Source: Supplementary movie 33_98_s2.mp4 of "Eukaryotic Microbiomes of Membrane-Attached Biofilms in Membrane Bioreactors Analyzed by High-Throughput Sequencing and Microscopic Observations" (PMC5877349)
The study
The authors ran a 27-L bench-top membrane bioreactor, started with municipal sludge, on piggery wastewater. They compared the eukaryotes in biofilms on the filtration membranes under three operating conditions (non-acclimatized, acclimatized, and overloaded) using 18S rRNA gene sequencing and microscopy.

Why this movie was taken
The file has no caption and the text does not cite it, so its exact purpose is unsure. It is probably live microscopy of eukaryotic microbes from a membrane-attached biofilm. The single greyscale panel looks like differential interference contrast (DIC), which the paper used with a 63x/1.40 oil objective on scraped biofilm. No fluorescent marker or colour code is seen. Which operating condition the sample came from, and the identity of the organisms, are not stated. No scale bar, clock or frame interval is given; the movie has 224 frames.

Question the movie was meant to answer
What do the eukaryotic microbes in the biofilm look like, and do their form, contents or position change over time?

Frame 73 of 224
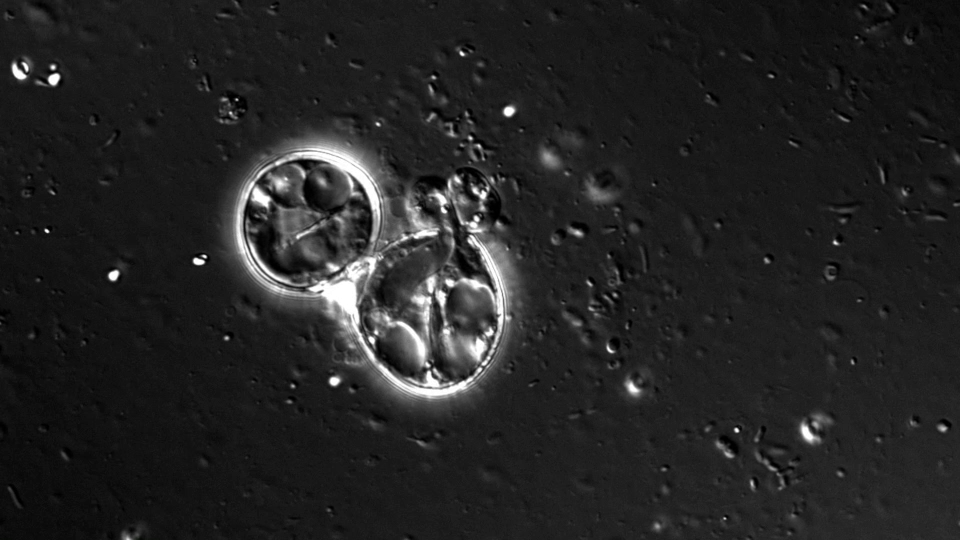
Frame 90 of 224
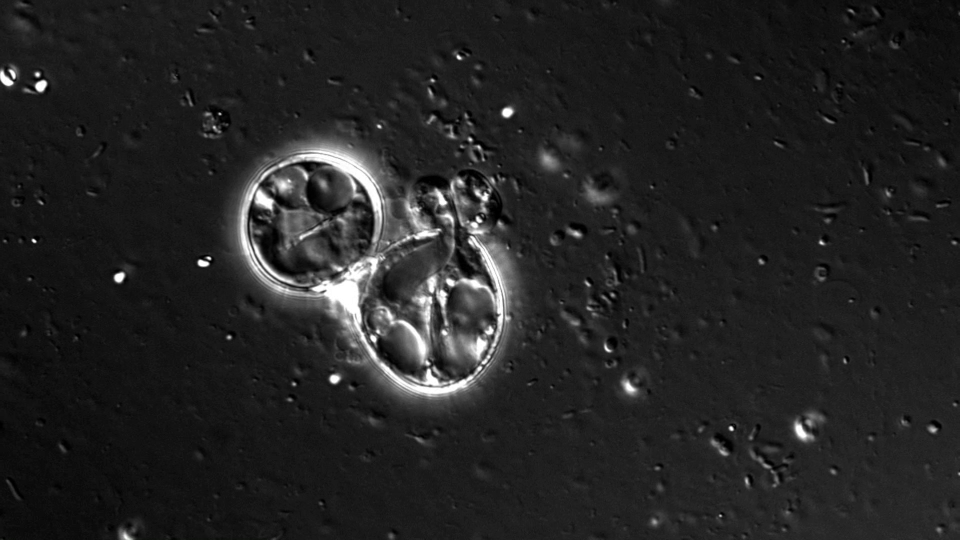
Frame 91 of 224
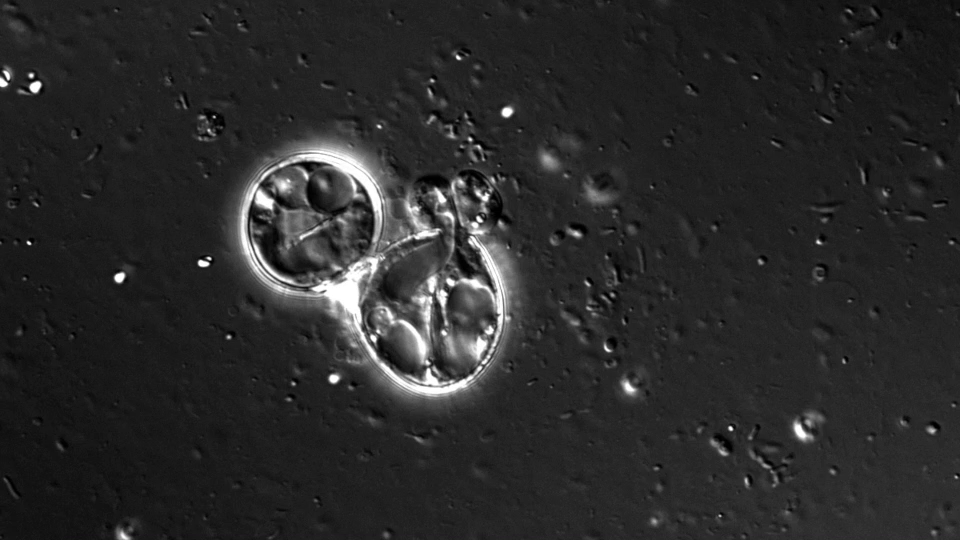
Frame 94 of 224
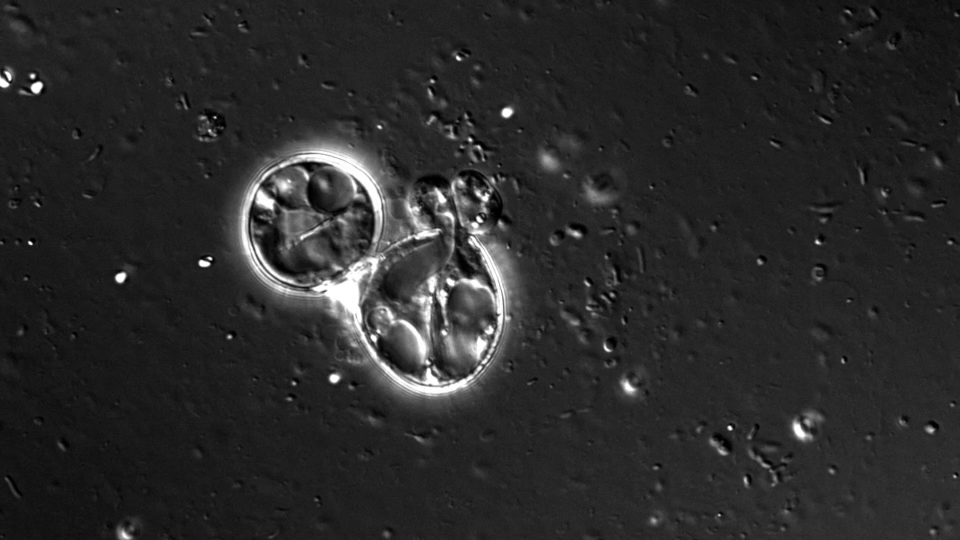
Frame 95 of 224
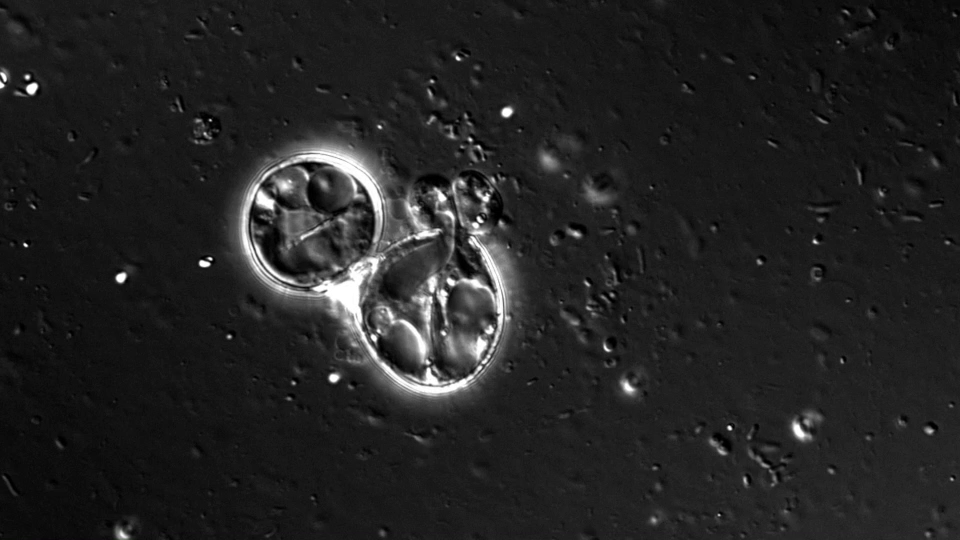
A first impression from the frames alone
A soft, membrane-bound compartment squeezes through a narrow wall opening and rounds up outside without bursting. Seen: the compartment tapers into a neck at the gap (about frames 64-73), sends a strand into the lobe (about 83-96), and swells into a smooth bulb there (123-223), while the part inside shrinks to a small remnant. The earlier notes found that the outlined areas inside and outside stay nearly constant in total. Inference: one closed vacuole is passing a constriction under a small, sustained pressure difference, in effect a natural micropipette aspiration. The other large inclusions remain inside, so the transfer looks selective for the compartment nearest the gap or the softest one. Known: oomycete and chytrid sporangia discharge through pores and cysts hatch, but in those cases cytoplasm, spores or a whole cell usually leave. No pulsing or struggling is visible, so damage-driven herniation is the simplest reading, though a programmed exit is not excluded.

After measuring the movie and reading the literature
Damaged cell's fluid sac squeezes through wall gap
In one broken, walled microbe from reactor biofilm, a smooth sac narrows to about a third of its width, slides slowly through a gap in the wall and refills outside without visibly bursting, most likely a passive leak from a damaged cell; what drives it is untested.

What cannot be tested comes first. There is one event, in one cell, in one movie, with no z-stack, dye, clock or scale. Membrane identity, viability and driving force are therefore open.

The movement itself is real. In an oval, thick-walled cell with a ragged gap, a smooth grey compartment reaches the gap, narrows to about 10-15 px (its own width is about 35 px) and fills a bulb outside. Outlines put its outside share at 0 at frame 60, 0.51 at 184 and 0.70 at 224. The rear edge, tracked automatically, advances with 1 backward step of 37. Outline error is 14-30% for most single areas, so the trend is firm but the totals are not. The round cell's wall stays sharp, which argues against focus drift.

Several results go against the first reader. Total area is roughly constant only to frame 184, then appears to fall. The bulb is elongated and angular. A bright granule sits in the late neck, so continuity at the end is not shown. The transfer is not selective: granular material fills the left lobe first, and another lobe is outside from the start.

The neighbouring cell, with no visible gap, also shrinks by 16% in radius, with its inclusions, and the debris field tends to converge. This points to a change in the whole preparation, such as osmotic change or slide relaxation. But the neighbour's shrinkage rate does not follow the sac's speed (correlation 0.17), so I do not claim that wall contraction pumps the sac out.

Passive herniation from a damaged cell remains the best reading, about 70%. Hatching or discharge (about 13%) usually releases whole cells, with struggling in ciliates. A predator (about 6%) is possible in principle, but none is seen.

The source paper does not report it: its text, Fig. 1 and the readable supplement were checked (page 5 could not be shown). The missing Fig. S2, on chytrid-like microbes, may be this movie; that is an inference. The nearest opened result is wall-defective fission yeast, whose contents flow through a wall hole under turgor and whose nuclei deform in the neck. What remains new is only a clear single example with a large smooth compartment in an unidentified environmental cell. A z-stack, membrane and viability dyes, and osmotic shifts on broken and intact cells would decide it.

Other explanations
1. Two separate bodies, or a focal artefact: about 6%. For: one plane, late fall in total area, no proof of late continuity. Against: wall sharpness did not fall and one outline with a neck is followed through many images.

2. Programmed exit (sporangium discharge or cyst hatching): about 13%. For: paper reports chytrid-like microbes and ciliates. Against: in ciliate excystment a whole cell leaves, with struggling; here contents stay behind, the lobes share a ragged gap, and no spores, cilia or struggling are seen.

3. A predator drawing contents out: about 6%. For: such feeders exist and a low-identity Orciraptor relative is in the tables. Against: no independent feeder or pseudopod visible.

4. Other, such as swelling of an exposed compartment: about 5%. Against: the total does not grow.

Driver (separate, undecided): osmotic shrinkage, wall recoil or slide relaxation. For a preparation-wide change: neighbour and debris. Against close coupling: correlation 0.17.

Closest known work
Nearest: PMC3892166 (opened, passages). Wall-defective fission yeast protrude by slowly 'flowing out' of a hole in the wall; turgor drives it, and nuclei deform while passing the neck. Same: slow outflow through a wall hole, with an organelle squeezing through a neck. Differs: mutant yeast, many cells, pressure tested by osmolarity. Left as new here: a single large smooth compartment doing this in an unidentified environmental cell, n = 1.

PMC4070682 (opened, passages): Colpoda excystment driven by a large vacuole; a whole live ciliate emerges.

PMC9721047 (opened, passages): protoplast feeders perforate walls and extract contents; prey vacuoles usually disintegrate.

PMC11358034 (opened, passages): vampyrellid extraction with an initial turgor-driven eruption.

PMC9944300 (not opened, search abstract only): giant-vacuole and inverse-bleb model; related mechanics.

Ten searches found no paper with this exact event; that is a limited search.

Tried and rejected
- Wall contraction in step with extrusion: my first draft said 'in step'; rates correlate only 0.17, so withdrawn.
- Automatic front tracking stuck on a static bright line at the gap; discarded, kymograph by eye used instead.
- Ellipse fit of the oval wall diverged; peak readings jump between edges, so no exact oval shrinkage is claimed.
- Uniform zoom: debris tiles drift in different directions. Global relaxation is not excluded.
- Debris convergence: -0.14 or -0.22 by step size, although synthetic warps were recovered; only the sign is used.
- Focus drift: wall sharpness did not fall.
- Selectivity for one compartment: rejected.
- Constant total area: holds to f184 only, and within outline error.
- No time or length scale, so no speeds or pressures.

